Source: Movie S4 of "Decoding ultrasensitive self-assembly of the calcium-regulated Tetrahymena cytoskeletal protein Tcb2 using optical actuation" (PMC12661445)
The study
The authors use patterned UV light (390 nm) to release calcium from a photocaged chelator, DMNP-EDTA, in solutions of purified recombinant Tcb2, and study how calcium binding relates to self-assembly of the protein. No cells are present.

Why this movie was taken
It compares wild-type Tcb2 with four single alanine mutants, each altering one predicted calcium-binding site: EF1 (D37A) and EF2 (D79A) in the N-terminal domain, EF3 (D141A) and EF4 (D184A) in the C-terminal domain. Layout: WT left; EF1 and EF2 top; EF3 and EF4 bottom. Images are grey transmitted light (brightfield in the paper's network assays), with no fluorescent marker. The red circle appears to mark the illuminated region. Cartoons beside panels show two green domains with red calcium sites; the pale site is the mutated one. On-screen labels: region diameter 100 µm, pulse 5 s, intensity 100% (the main text gives 50 µm and 10 s for this test). Scale bars 100 µm. Each panel has a clock in seconds; it reads 0 in both the first and last frames, so playback may restart. Frame interval not stated.

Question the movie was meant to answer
How does each solution respond to the same light pulse, and does the response differ between wild type and the mutants?

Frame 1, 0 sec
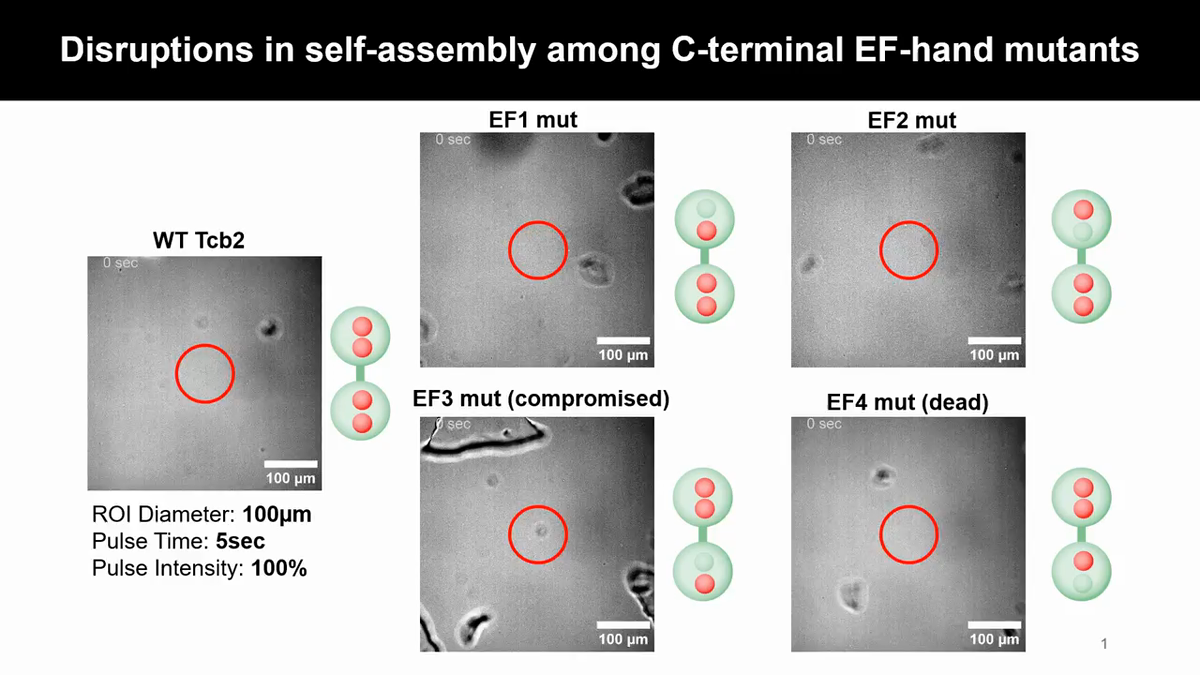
Tcb2 is a calcium-binding protein of the *Tetrahymena* cytoskeleton, filmed here as purified protein with no cells or motors. Its N- and C-terminal domains each carry two EF-hands, loops whose acidic side chains hold a calcium ion. In EF-hand proteins generally, calcium binding changes the domain's shape and can expose surfaces that bind partners. In Tcb2, such surfaces probably let molecules join into a network.

DMNP-EDTA keeps calcium caged until UV breaks the chelator, so a brief pulse should raise free calcium locally, before diffusion and remaining chelator lower it again. Each mutant swaps one aspartate for alanine, probably removing a calcium-coordinating oxygen and weakening that site. The experiment therefore asks which sites assembly needs. The labels "compromised" (EF3) and "dead" (EF4) are the authors' conclusions, not yet something we can see.

At clock zero, none of the five solutions shows a calcium-triggered network: the target circles lack fibrous or dense material, so Tcb2 is probably still dispersed. Brightfield would miss small oligomers. The scattered bodies, including the small spot inside EF3's circle and the large dark-edged structures around it, are already present and could be old aggregates or debris, so they cannot count as responses to the pulse.

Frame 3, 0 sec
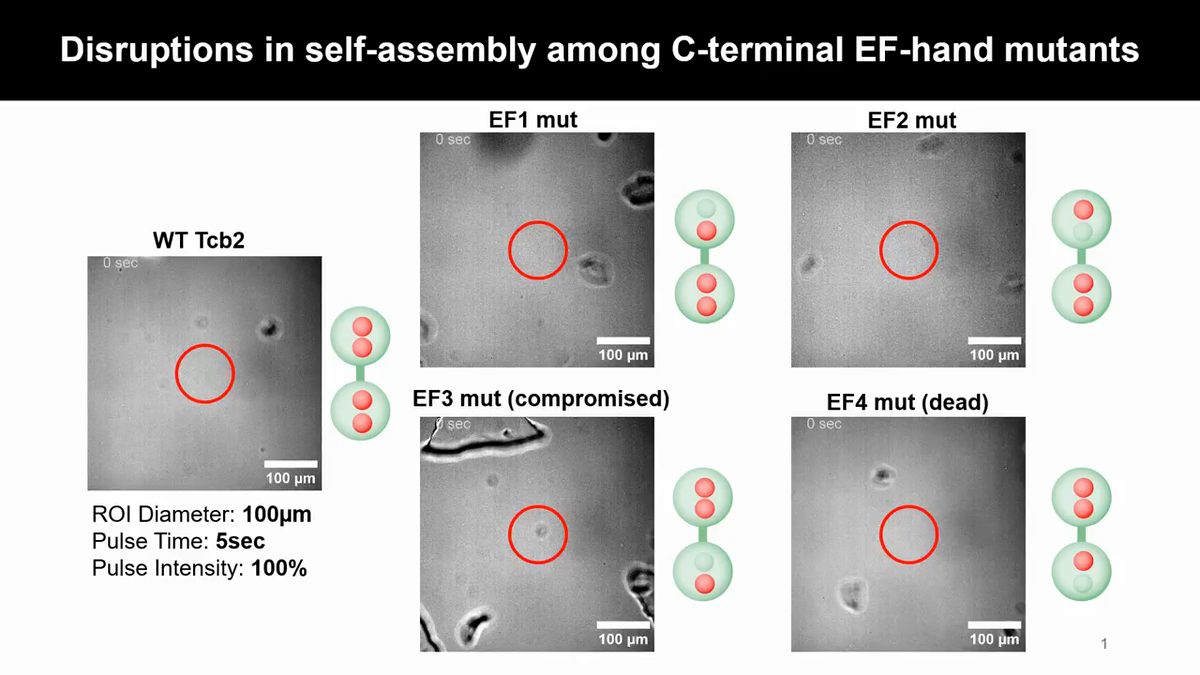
None of the five Tcb2 solutions has visibly changed. No network has formed inside any target circle, wild type included, and the older bodies around them keep their places and shapes. All the clocks still read zero, so this is the same starting state and not a failure to respond: nothing here shows that calcium has yet been released, and wild type and mutants cannot yet be told apart. Nor does it show that the proteins stay dispersed over time without calcium, since no experimental time has visibly passed.

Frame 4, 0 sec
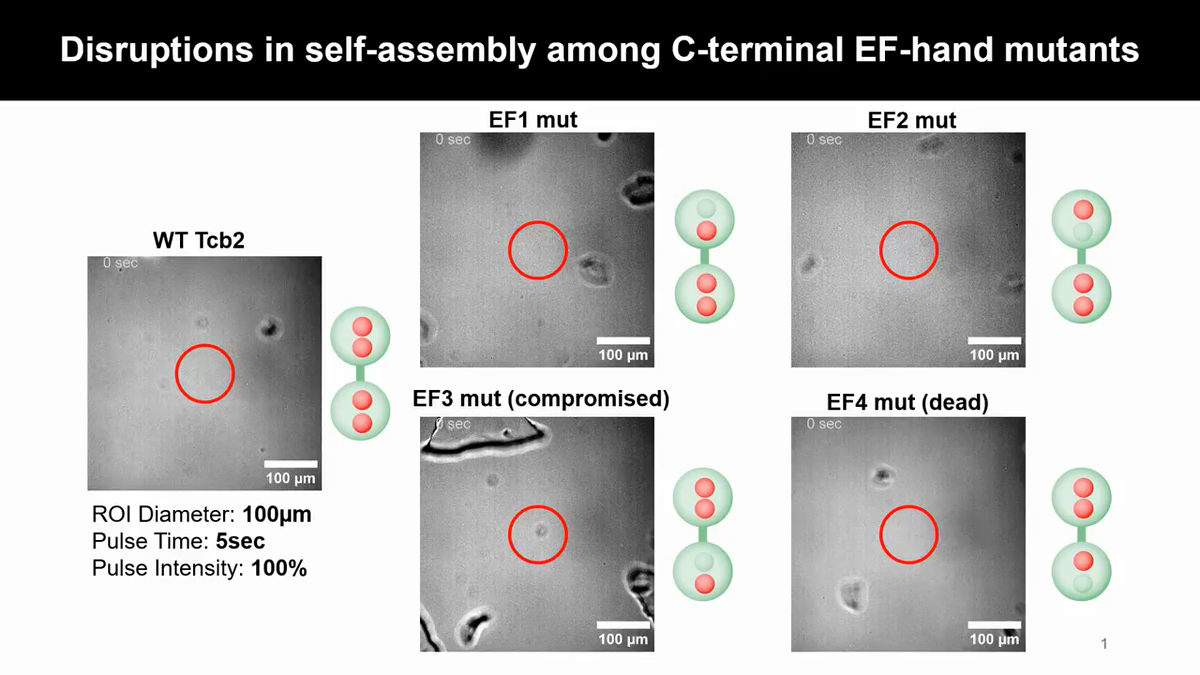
Wild-type Tcb2 and the four mutants all remain in their starting state: no network has appeared inside any target circle, and the wild-type solution looks as uniform within its circle as in the fluid around it. The older bodies, including the spot inside EF3's circle, have not grown, moved or recruited visible material. The clocks count whole seconds and still read zero, so only a fraction of a second of pre-pulse time has passed, and it adds no evidence about how any of the proteins handles calcium. It does leave a clear baseline, in which fibrous or dense material that later appears inside a circle can be read as new assembly, with EF3's existing spot as the one exception to discount.

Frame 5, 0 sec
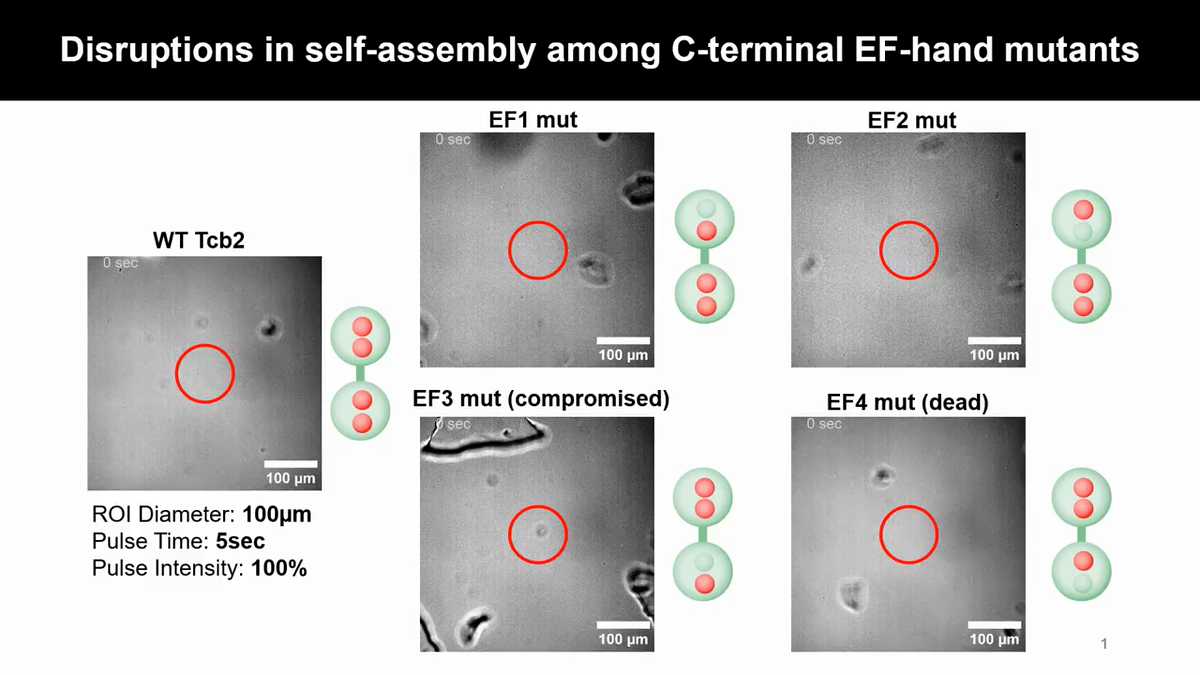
Wild-type Tcb2 and its four EF-hand mutants still show no assembly: every target circle stays free of network, the pre-existing bodies are unchanged, and all the clocks read zero. No circle has been lit yet, so this is a short pre-pulse wait and not a period in which the proteins were challenged with calcium and failed to respond. EF4's clear circle, in particular, cannot yet be taken as support for its "dead" label, since the wild-type circle is equally clear.

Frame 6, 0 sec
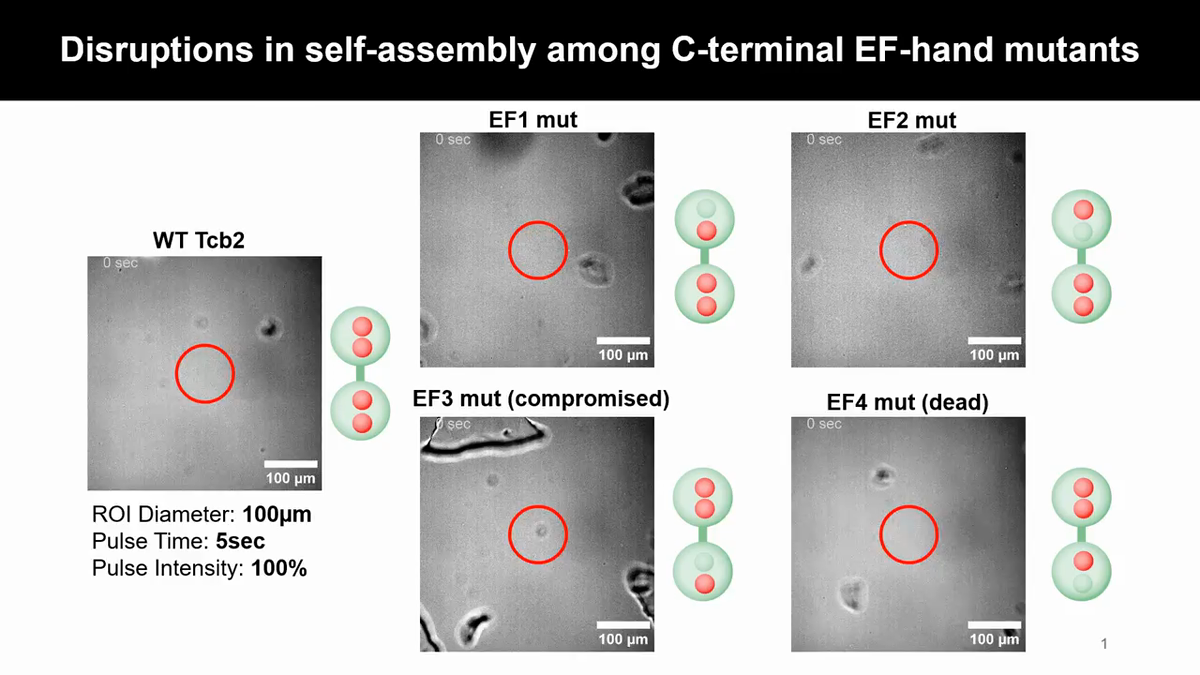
Wild-type Tcb2 and the four EF-hand mutants remain as they were: no network has appeared in any target circle, the older bodies beside them are unchanged, and every clock still reads zero. The wild-type protein, with all four calcium sites intact, is the positive control here, and its circle is as clear as EF4's. Until it assembles, an empty mutant circle says nothing about which sites matter. This short wait before the light tells us only about the starting state, in which all five proteins are probably still dispersed and most of the calcium is probably still caged.

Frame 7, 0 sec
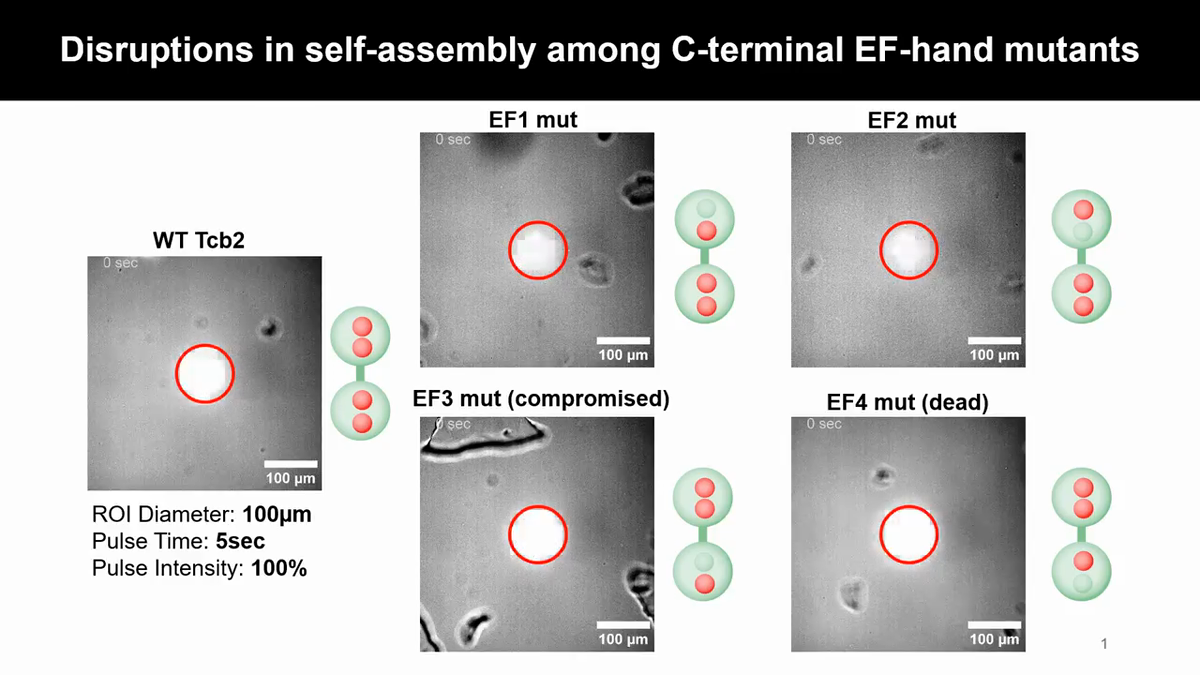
The light pulse has begun in all five solutions, so DMNP-EDTA is probably now being broken inside each circle and handing its calcium to the Tcb2 there. The sudden, sharply bounded glare filling every circle is the illumination itself overwhelming the camera, not protein assembling: it appears in the EF4 mutant as in wild type. Its slightly lower brightness in EF1 and EF2 more likely reflects exposure or display than weaker calcium binding. The lit area is about as wide as the 100 µm bar, matching the on-screen diameter.

Whether any protein has begun to join is hidden beneath the glare. Outside the circles, the solutions show no network and the older bodies are unchanged. Freed calcium should begin diffusing outward, slowed by capture on intact chelator and on Tcb2's own sites. All five proteins have visibly received light, so differences after the pulse can begin to be compared, though equal calcium release is still assumed.

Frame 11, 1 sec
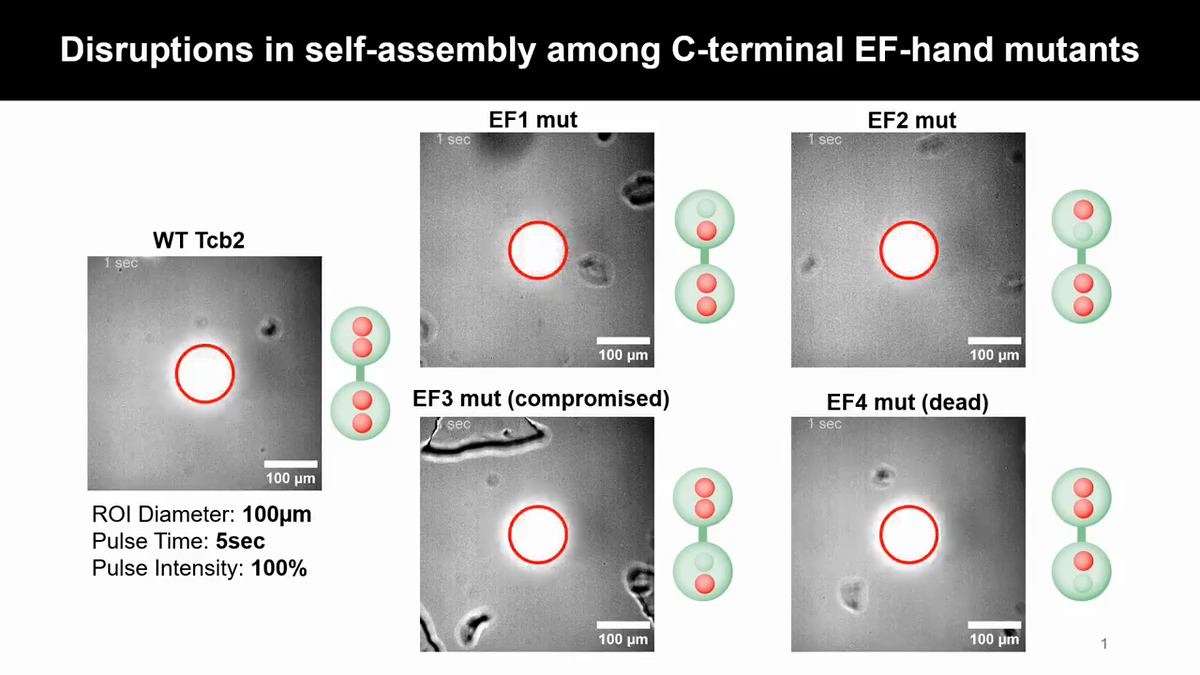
All five Tcb2 solutions are now about half a second into the pulse, although the clock, which started before the light, already reads one. Calcium is probably still being freed inside each circle faster than it can leave. In other work, DMNP-EDTA lets go of its calcium within milliseconds of being cut by light (PMC13035854), and EF-hands usually bind within milliseconds. Intact calcium sites near the light are therefore probably already filling, while any joining of molecules into a visible network would take longer or is hidden by the glare.

EF1 and EF2 now saturate the camera like the others, so their earlier dimness was not a property of the mutant proteins. The soft glow just outside the circles is probably scattered light rather than spreading assembly, since it also surrounds EF4 and has no fibrous texture. If it includes UV, it may free a little calcium beyond the edge. The surrounding fluid shows no network and the older bodies are unchanged, so wild type and mutants still cannot be ranked.

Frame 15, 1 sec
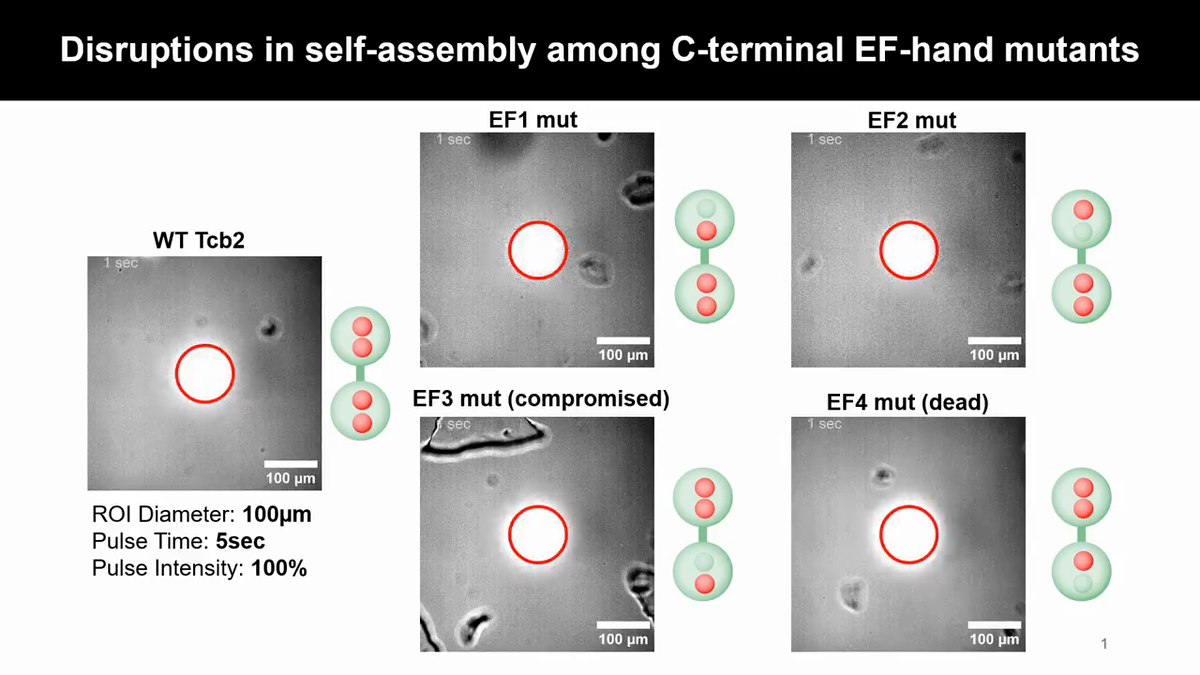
Wild-type Tcb2, EF1 and EF2 give a first faint hint of assembly about a second into the pulse: the glow just outside their circles, having levelled off, has begun to dim by one to three percent, while EF3's stays level and EF4's keeps brightening. New material that scatters or blocks light would do this, but the change is too small to rank the proteins. No grains can be seen around any circle, all five circles are still saturated, and any joining of protein inside them remains hidden.

Free calcium could in principle diffuse tens of micrometres in a second, but calcium-free DMNP-EDTA and Tcb2's own sites probably catch some of it near the edge. The absence of visible grains therefore fits calcium being held locally, but fits equally well a network that needs longer to grow to a visible size. The different glow around EF3 and EF4 is only weak support for their "compromised" and "dead" labels.

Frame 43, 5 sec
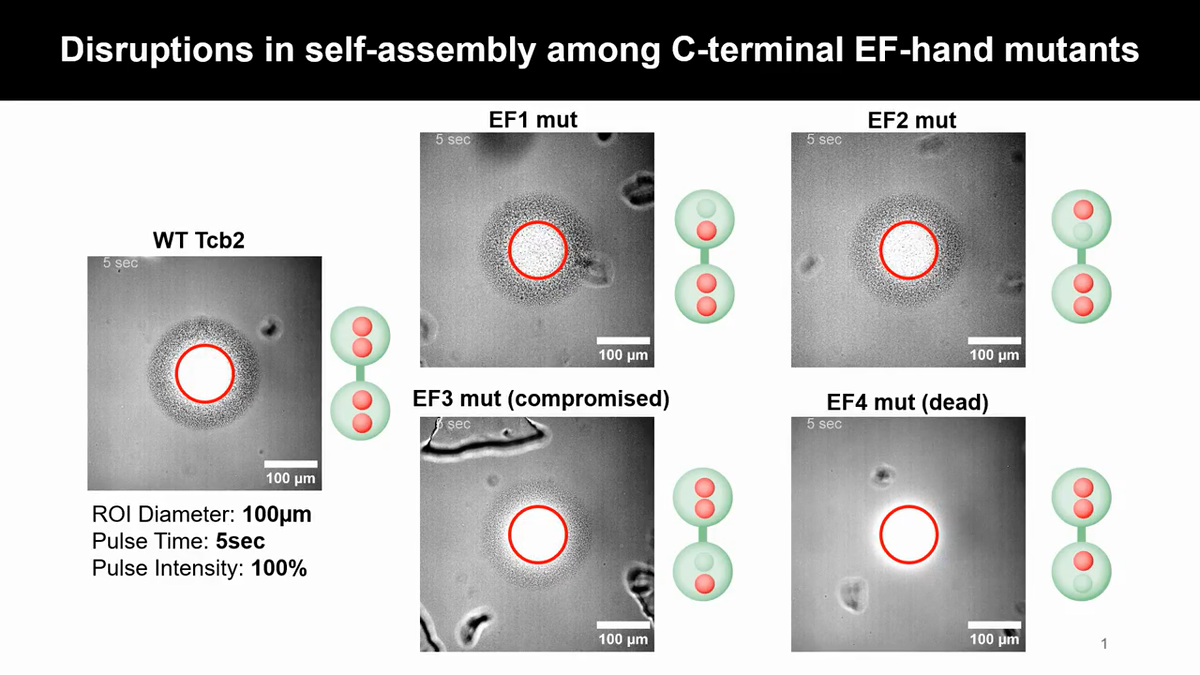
Wild-type Tcb2 has now assembled, and so have the EF1 and EF2 mutants: their first grains appeared just outside the circle a little over a second after the light came on, and each protein has since built a dense granular ring about 200 µm across, twice the width of the still-lit circle. Grains also show through the glare inside EF1's and EF2's circles. Neither N-terminal site is therefore needed on its own for this response, though small differences in rate or density could be missed.

EF3 assembles a fainter, sparser ring, whose first grains became visible a few tenths of a second later than the others', partly perhaps because its glow is stronger. Once formed, its edge keeps pace with theirs: in the last second or so of light all four edges advance by about 10 µm, with no sign of stopping. EF4 shows only smooth glow, with no grains outside its circle; the inside stays hidden. C-terminal calcium binding thus probably drives the association, with EF4 the more critical site, assuming equal protein and calcium release.

Calcium diffusing outward, or scattered UV, could explain assembly beyond the circle. The lack of visible grains at one second now looks like a growth delay rather than tight calcium confinement.

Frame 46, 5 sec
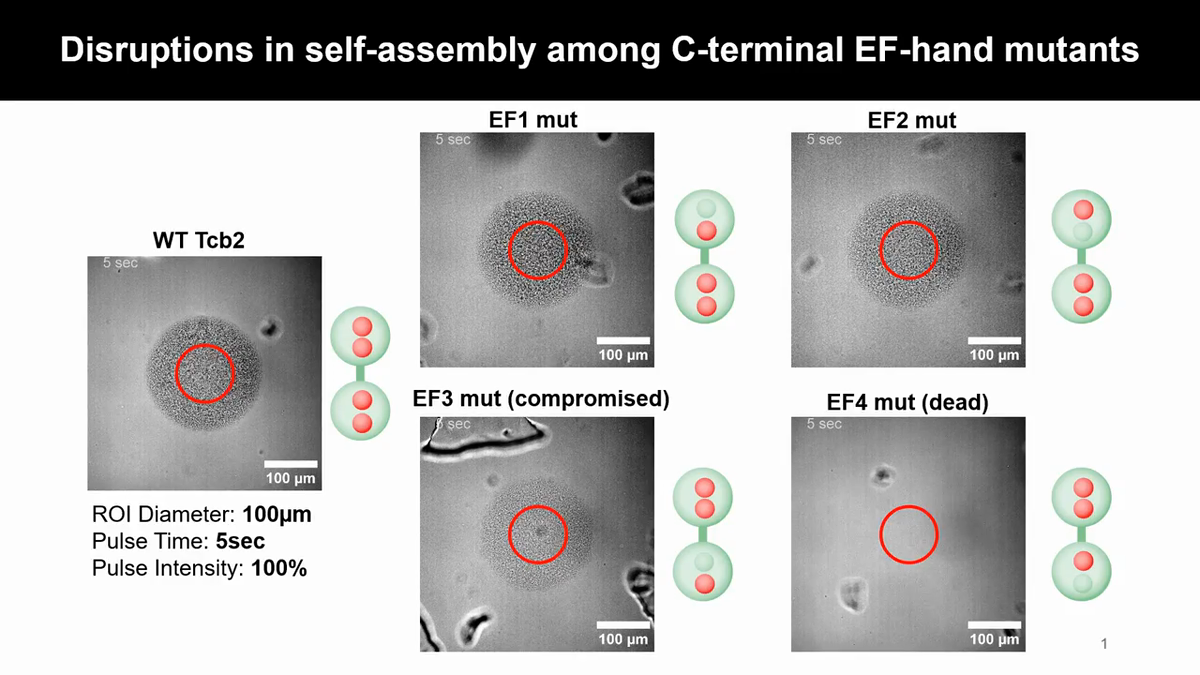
The pulse has ended, and wild-type Tcb2, EF1 and EF2 prove to have assembled throughout the lit zone as well as around it: each now shows a continuous granular disc roughly 200 µm across. Losing one N-terminal site therefore still permits assembly where calcium release should be greatest.

EF3 also fills its circle, but with finer, fainter grains; its darker spot was there before the pulse. Its disc reaches nearly as far as wild type's, so calcium probably spread similarly, and weakening EF3 seems to reduce how much protein joins, or how densely it packs, more than how far assembly extends.

EF4's circle, hidden until now, holds no grains. Its fluid is only smoothly darker than before the pulse, by three to four percent inside the circle, against almost 30 percent for wild type. This slight shade could be light-absorbing products of the cut chelator or oligomers too small to resolve; if the former, the light did act there. It is the strongest support yet for the "dead" label, though calcium release was not measured here.

The discs have not shrunk since the light stopped, so assembly outlasts the pulse at least briefly. Bound calcium probably leaves slowly, or the joined molecules hold together for a time.

